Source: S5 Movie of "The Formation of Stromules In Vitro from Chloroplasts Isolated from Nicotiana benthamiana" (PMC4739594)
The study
The authors isolate intact chloroplasts, settle them on poly-L-lysine-coated coverslips in a perfusion chamber, add different plant extract fractions, and watch by confocal microscopy for stromules, which are stroma-filled tubules extending from the plastid body.

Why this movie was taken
It tests extract treated with heat. A concentrated leaf extract fraction (retained by a 100 kDa filter) was held at 70 °C for 10 min, cleared of aggregates by centrifugation, kept on ice and added to the chloroplasts. Single merged panel: grey/white is NRIP1-Cerulean, a marker of the stroma; red is chlorophyll autofluorescence, marking thylakoids. Objects with red only show chlorophyll without detectable stromal marker. The printed clock (min:s) runs from 00:00 to 19:55 over 240 frames, about 5 s apart. The exact moment of extract addition is not stated for this movie; in other time-lapses of the paper it was about 1 min after the start. Scale bar 30 µm according to the caption (the related figure gives 15 µm, so the scale is uncertain).

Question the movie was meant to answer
Does the shape of isolated chloroplasts change when heat-treated extract is added, and if so, when and in how many of them?

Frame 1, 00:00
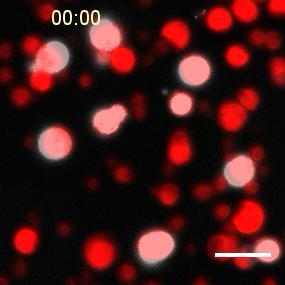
These are chloroplasts removed from their cells. In an intact chloroplast, a double-membrane envelope encloses the soluble stroma, reported here by NRIP1-Cerulean, and the chlorophyll-bearing thylakoids. In leaf cells, the envelope can extend stroma-filled stromules, which usually lack chlorophyll, and work in living cells links their extension and movement to the cytoskeleton. Isolation removes the organised cytoskeleton, so the experiment asks what extract components can still do to the envelope. Heating to 70 °C should denature many proteins, so a response would point to a heat-stable factor, and no response would suggest a heat-labile one, if untreated extract is active.

At the start, about nine chloroplasts clearly retain stroma, and none has a distinct stromule. Most are rounded, but one is already two-lobed, perhaps deformed or two touching plastids, so it must not be counted later as a response. In several, stroma forms a smooth crescent beside the thylakoids, showing that the envelope already stands away from them on one side, probably through mild swelling or thylakoid displacement. The many chlorophyll-only bodies have probably ruptured and lost their stroma, although weak marker expression is possible; they cannot report stromules. Some are blurred because they lie outside the focal plane.

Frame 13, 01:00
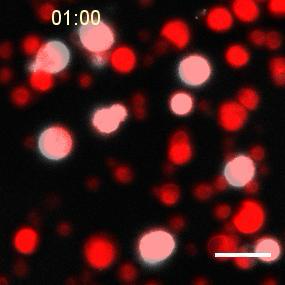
The chloroplasts hold their shape through this first minute: no stroma-bearing plastid extends a distinct stromule, the one-sided stromal crescents persist, and the two-lobed body stays two-lobed. NRIP1-Cerulean remains confined, so these envelopes are still retaining their stroma, and the crescents are not swelling quickly. If extract was added at about 1 min, as in the paper's other time-lapses, this is mainly a pre-treatment baseline, so it says nothing yet about heat-treated extract.

One chloroplast shifts sideways by roughly a quarter of its width, mostly in the first 20 s, while its neighbours stay put. It is probably loosely attached to the poly-L-lysine and pushed by fluid or settling; with no organised cytoskeleton, active transport is unlikely. The diffuse stromal signal beside it was already there and becomes clearer as the plastid moves off. It is probably an out-of-focus or leaking neighbour, not a new stromule.

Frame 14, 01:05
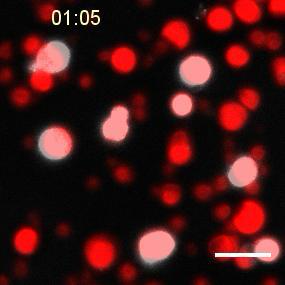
A brief push of fluid has probably just passed over the chloroplasts, which fits extract being added at about 1 min, although these frames cannot confirm it. One of the nine stroma-bearing plastids vanishes within 5 s, together with the diffuse stromal patch beside it. Its NRIP1-Cerulean and chlorophyll disappear together, so it most likely detached from the poly-L-lysine and was carried away or out of focus. If only the envelope had burst, the stroma would be lost but the thylakoids would probably remain.

The two-lobed body shifts by about a quarter of its length and turns roughly 40°, yet its lobes stay joined, so they are one deformed plastid or two firmly adhering ones. Its sharper waist may only reflect the new orientation. A crescent-bearing chloroplast also shifts and tilts, while firmly held neighbours barely move. No distinct stromule appears, so this is mechanical displacement, not an envelope response, and eight stroma-bearing plastids remain to be scored.

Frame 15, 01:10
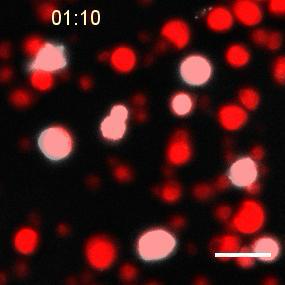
The chloroplast envelope is now changing shape, not just being pushed about. Within 5 s, one of the eight remaining stroma-bearing plastids goes from rounded to angular: its broad stromal crescent collapses, and NRIP1-Cerulean now overlaps nearly all the chlorophyll, with short stromal points at its corners. The marker stays bright, so this plastid has not simply burst and emptied. Its envelope has probably drawn in around the thylakoids, either because the stroma lost water or because something in the extract is pulling on or adhering to the membrane. The blunt points are too short to call stromules, and the fringe on one side was already present.

Stromal margins also narrow on the large lower plastid, the upper round one and the one that tilted earlier, which suggests a shared cause such as a change in osmolarity, although tilt or a focus shift could contribute. The two-lobed plastid keeps its form. If heat-treated extract has just arrived, this timing fits a rapid response, but flow is not excluded.

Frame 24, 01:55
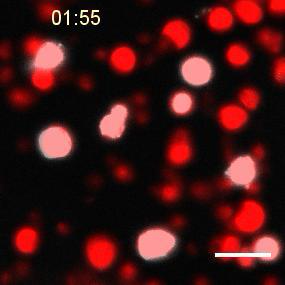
Most envelopes keep drawing in around their thylakoids, mostly by about 01:30. The shrinkage is shared: by 01:55 the upper round plastid's stromal outline has lost about a tenth of its area since 01:05, the small round one has also shrunk by about a tenth, and the two-lobed one is narrowest at about 01:20 and then partly recovers. On the left-hand plastid, the crescent thins, NRIP1-Cerulean spreads over chlorophyll previously left bare on the opposite side, and the lower edge flattens, though its area has not yet fallen. The lower-right plastid does not shrink. Loss of water from the stroma explains a change in several unmoved plastids better than tilt does, although a slight focus shift could add to it.

A shrinking stroma would leave spare envelope membrane, which may explain the small projections. The plastid that turned angular at 01:10 smooths into an ovoid, so its corners were transient, but a thin stromal loop appears at its edge by 01:20 and then shrinks to specks. The right-hand chloroplast forms a short beak by 01:20 and keeps it, with a smaller point below; each reaches only about a tenth of the plastid's width. A heat-stable factor acting locally on the membrane remains possible.

All eight stroma-bearing plastids retain their marker, and none has extended a clear stromule.

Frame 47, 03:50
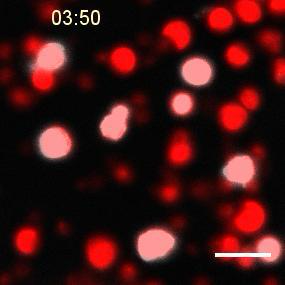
The envelopes are smoothing rather than extending: the small projections that followed the disturbance at about 01:05–01:10 shrink or blunt instead of growing into tubules. On the right-hand chloroplast, the narrow beak gradually becomes a broad, low stromal bulge, and the point below shortens, while the outline regains about 6% of its area. By 03:50 a faint, ragged stromal fringe lies along that lower edge, perhaps a shallow membrane fold or slight motion during the scan.

The two-lobed plastid regains about as much area and its roughened outline smooths, and the upper-left plastid loses its edge specks. The others do not yet recover uniformly. The large lower plastid's underside dents inward at about 02:50 and fills out again by 03:50. The left-hand plastid rounds up but its outline shrinks by about 7%, as a sliver of chlorophyll reappears beyond its stroma, and the upper round one stays small. Water loss has therefore probably ended in some plastids while continuing in others; where size returns, slight water uptake or membrane tension could be drawing spare envelope back into a smooth surface.

This weakens the idea of a sustained pull by a heat-stable factor and fits a brief osmotic or mechanical disturbance better. All eight plastids keep their NRIP1-Cerulean, and none has formed a clear stromule.

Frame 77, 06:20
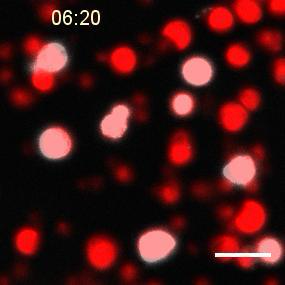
The chloroplasts have reached a nearly stable state: about five minutes after the probable extract addition, none of the eight stroma-bearing plastids has extended a stromule, and all keep their NRIP1-Cerulean.

The slow changes are stromal pockets, not tubules. The upper-left plastid broadens slightly, and from about 04:15 a rim of stroma without chlorophyll appears on its outer side, so its envelope again stands away from the thylakoids there. The right-hand plastid's low bulge becomes a smoother chlorophyll-free pocket, while the point and ragged fringe along its lower edge shrink. Slight water uptake into the stroma could round the envelope in this way and take up spare membrane, although thylakoid displacement or tilt could also expose stroma on one side.

The round plastids, the large lower one and the two-lobed body essentially hold their shape. This further weakens the case for a heat-stable factor that pulls out tubules, but a slower response is not yet excluded.

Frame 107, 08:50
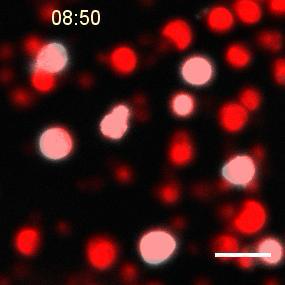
The chloroplasts continue their slow rounding, and still none of the eight stroma-bearing plastids extends a stromule, nearly eight minutes after the probable extract addition. The large lower plastid, which had held its shape until now, gradually loses its blunt lower corner and becomes a smoother ovoid, though its opposite end is still slightly pointed. A thin rim of stroma without chlorophyll becomes clear along its lower edge, so its envelope is beginning to stand away from the thylakoids there. The right-hand plastid's thylakoid-filled body also rounds up, leaving its chlorophyll-free stromal pocket as a more distinct cap that does not lengthen. The waist of the two-lobed plastid becomes shallower on one side.

Such smoothing is what an envelope under membrane tension would do, probably helped by slight water uptake into the stroma; these outlines grow by only about 3%. The upper-left plastid's stromal rim and the left-hand one's exposed chlorophyll become slightly clearer, so stroma and thylakoids may still be shifting relative to each other, although tilt could do the same. All eight keep their NRIP1-Cerulean, so leakage does not explain the missing stromules. These plastids are relaxing, which further weakens the case for a heat-stable tubule-pulling factor.

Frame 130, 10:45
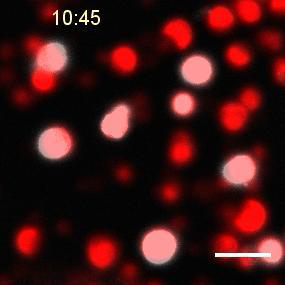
The chloroplast envelopes keep moving toward simple rounded shapes, and none of the eight stroma-bearing plastids extends a stromule, nearly ten minutes after the probable extract addition. The large lower plastid gradually loses the last of its blunt side and is almost circular by 10:45. It becomes slightly narrower and taller, with little change in its visible area, so it is mainly redistributing its contents under envelope tension. Marked swelling is not needed to explain this, although one optical section cannot measure volume.

The right-hand plastid's stromal cap becomes shallower and merges into a smoother oval outline, leaving only a tiny fleck below: the pocket is being absorbed rather than drawn into a tubule. The two-lobed plastid also smooths along one side but keeps its waist, so something, perhaps its thylakoids or firm adhesion, still holds that shape.

The upper round plastid, which had shrunk after the disturbance, begins to regain size, by about 3–5% in outline, while the small round one holds steady; slow water uptake could be starting in some plastids. NRIP1-Cerulean stays enclosed in all eight. A delayed stromule response to heat-treated extract looks increasingly unlikely.

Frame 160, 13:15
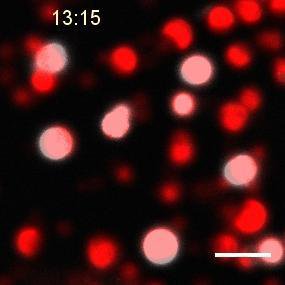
The chloroplasts are close to a rounded resting shape, and about twelve minutes after the probable extract addition none of the eight stroma-bearing plastids has extended a stromule. The right-hand plastid goes furthest: what remained of its cap gradually becomes a smooth, thin stromal crescent within an almost circular outline, and the last fleck below it disappears. Its envelope has absorbed the early projections, as expected of a membrane rounding under tension.

The left-hand plastid shows a slightly clearer chlorophyll-free crescent, and the stromal rim already present along the large lower plastid's edge extends round toward one side while its outline enlarges by about 5%. The left-hand and upper round plastids grow by about 3%. The stroma is probably taking up a little water, though thylakoids settling to one side or slight tilt could add to the crescents. The two-lobed body's waist softens a little but persists.

All eight keep their NRIP1-Cerulean, so intact plastids are present but form no tubules. In the paper's untreated-extract movie, several plastids put out projections from about 01:30 and still carry them many minutes later. The contrast supports loss of the activity on heating, although those are other plastids in a different field.

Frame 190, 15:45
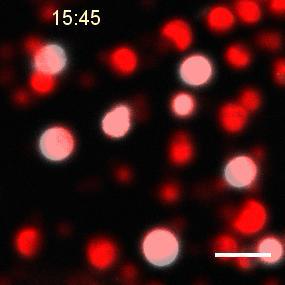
The chloroplasts are still rounding, with no tubules: more than fourteen minutes after the probable extract addition, none of the eight stroma-bearing plastids has extended a stromule. The two-lobed body gradually loses most of its waist and becomes a blunt pear shape. Its lobes blend into one smooth outline with continuous NRIP1-Cerulean, which favours a single deformed plastid relaxing under envelope tension over two adhering ones.

Stroma is also collecting on one side of the thylakoids. The large lower plastid's thin rim slowly thickens into a distinct crescent, and the right-hand plastid's crescent shifts toward its lower side as it completes its rounding. The large lower, upper round and left-hand plastids each enlarge by about 3–4% in outline, and the lower-right one by about 5%. Slight water uptake into the stroma is therefore probable and could lift the envelope where the crescents form; the right-hand and two-lobed plastids do not enlarge, so shifting thylakoids or tilt may matter more there. These smooth crescents show envelope separation without the narrow, local membrane extension that a stromule requires, and all eight plastids still retain their marker.

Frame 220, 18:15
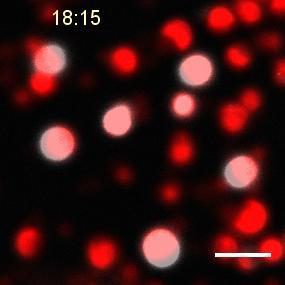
One chloroplast's envelope has failed: between 16:40 and 16:55 the lower-right plastid loses nearly all its NRIP1-Cerulean, about 40% of the displayed signal in the first 5 s, while its chlorophyll stays in place. Its stroma most likely escaped through a rupture and dispersed, leaving the thylakoids stuck to the coverslip, unlike the plastid swept away whole at 01:05. Broken chloroplasts typically lose soluble stromal protein but keep thylakoid protein (PMC8107281), which supports reading other chlorophyll-only bodies as burst chloroplasts. Seven remain to score.

This plastid's visible outline had slowly enlarged by roughly 10–20% since the start, so swelling probably burst it, though membrane damage from extract or illumination is possible. Among the survivors, stromal crescents widen slowly on the large lower and right-hand plastids, and the upper round plastid's becomes distinct. The large lower and upper round outlines enlarge by about 6–8% in this interval, so water uptake now looks more likely than tilt alone. The two-lobed body rounds almost completely at nearly constant area, strengthening the case for a single relaxing plastid.

No stromule forms, about seventeen minutes after the probable addition; the late change is swelling and one loss.

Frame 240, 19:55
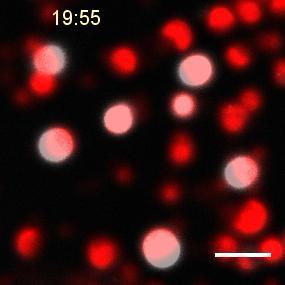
The chloroplasts end the movie as smooth bodies, nearly circular in section and without stromules, almost nineteen minutes after the probable extract addition. The formerly two-lobed plastid steadily loses its last blunt corner and becomes almost circular with almost no change in area, so it was almost certainly one deformed plastid that relaxed under envelope tension.

Stroma keeps pooling on one side: crescents widen slightly on the left-hand, right-hand, upper round and large lower plastids. In the left-hand and right-hand ones, NRIP1-Cerulean also thins over the chlorophyll on the opposite side, so the thylakoids are probably being pressed against the envelope there as the stroma slowly takes up water. The large lower and upper round plastids now exceed their starting outlines by roughly 10–20%. In other work, isolated chloroplasts swollen osmotically enlarge and break but form no stromules (PMC12608775), which matches this ending.

Of the nine initial stroma-bearing plastids, seven remain, one was swept away and one probably burst; none formed a clear stromule. The only rapid shape change, at about 01:10, was transient. In the paper's untreated-extract movie, by contrast, several plastids still carry projections at the end. This fits a heat-labile factor, perhaps a large protein or complex denatured or removed with the aggregates, though plastids in this field were never shown to be able to respond.

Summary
A chloroplast's envelope encloses the stroma, marked by NRIP1-Cerulean, and the thylakoids, marked by chlorophyll. A stromule needs a narrow, local extension of that envelope. Nine isolated chloroplasts clearly held stroma at 00:00. At 01:05, probably as extract flowed in, one was swept away and others shifted. By 01:10 the upper-left plastid had turned angular, and over the next few minutes seven of the eight remaining plastids shrank in outline, six by roughly 5–15% and the upper-left one by about 30%, probably through water loss.

Small projections appeared by 01:20, no longer than about a tenth of a plastid's width, and mostly shrank by 03:50; the right-hand plastid's bulge was absorbed by 13:15. Envelopes then relaxed under tension: the large lower plastid was nearly circular by 10:45, and the two-lobed one by 19:55. Stroma slowly pooled into one-sided crescents while several plastids enlarged again, the large lower and upper round ones ending roughly 10–20% above their starting outlines, probably through water uptake. Between 16:40 and 16:55 the lower-right plastid, which had also enlarged, lost its stroma but kept its chlorophyll, most likely by rupture. Seven remained, none with a clear stromule.

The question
Shape does change, but no stromules form: none of the eight plastids left after 01:05 extends one. One turns sharply angular at 01:10 and is ovoid by 01:55; most others shrink slightly, and two (upper-left, right-hand) show small, short-lived projections. Later, at least three (two-lobed, large lower, right-hand) become rounder, the opposite of tubule extension, as 06:20, 13:15 and 19:55 show. One probably bursts at 16:40–16:55.

The movie clearly shows no stromule response in this small sample. In the paper's untreated-extract movie several plastids put out projections from about 01:30, and in its apyrase-treated one from about 01:20; in both, projections are still present at the end. The contrast supports a heat-sensitive activity. It remains limited: these are different fields, the addition time is unmarked here, no buffer control is shown, and the plastids in this field were not shown to be able to respond. The shrinkage and later swelling cannot be assigned to the extract.

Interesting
1. The plastids shrink, then swell, as stroma and thylakoids separate into opposite sides. The upper round plastid falls about 15% in outline by 03:35 and ends about 10% above its start; crescents face different directions and chlorophyll-only bodies do not enlarge, so a shared focus drift is unlikely. The small round and upper-left plastids do not recover, so the response varies. Osmotic swelling of isolated chloroplasts is reported to enlarge and break them without stromules (PMC12608775). Moderately confident; test with z-stacks, an envelope marker and varied osmolarity.

2. The two-lobed plastid takes nearly 19 minutes to become round, with almost no net change in area. Continuous stroma and the smooth end shape favour a single plastid, perhaps slowed by stiff thylakoids or a residual division constriction. Confident that it relaxed, unsure what held the waist; test with 3D imaging and FtsZ or envelope labels, and photobleach one lobe to check stromal continuity.

3. One plastid loses its stroma within about 15 s, after more than 16 minutes intact and a slow enlargement of roughly 10–20%. Swelling could have ruptured it, though light damage or extract components could too. Rupture is likely, its cause uncertain; test with osmotic support, lower illumination, buffer alone and faster imaging with an envelope marker.

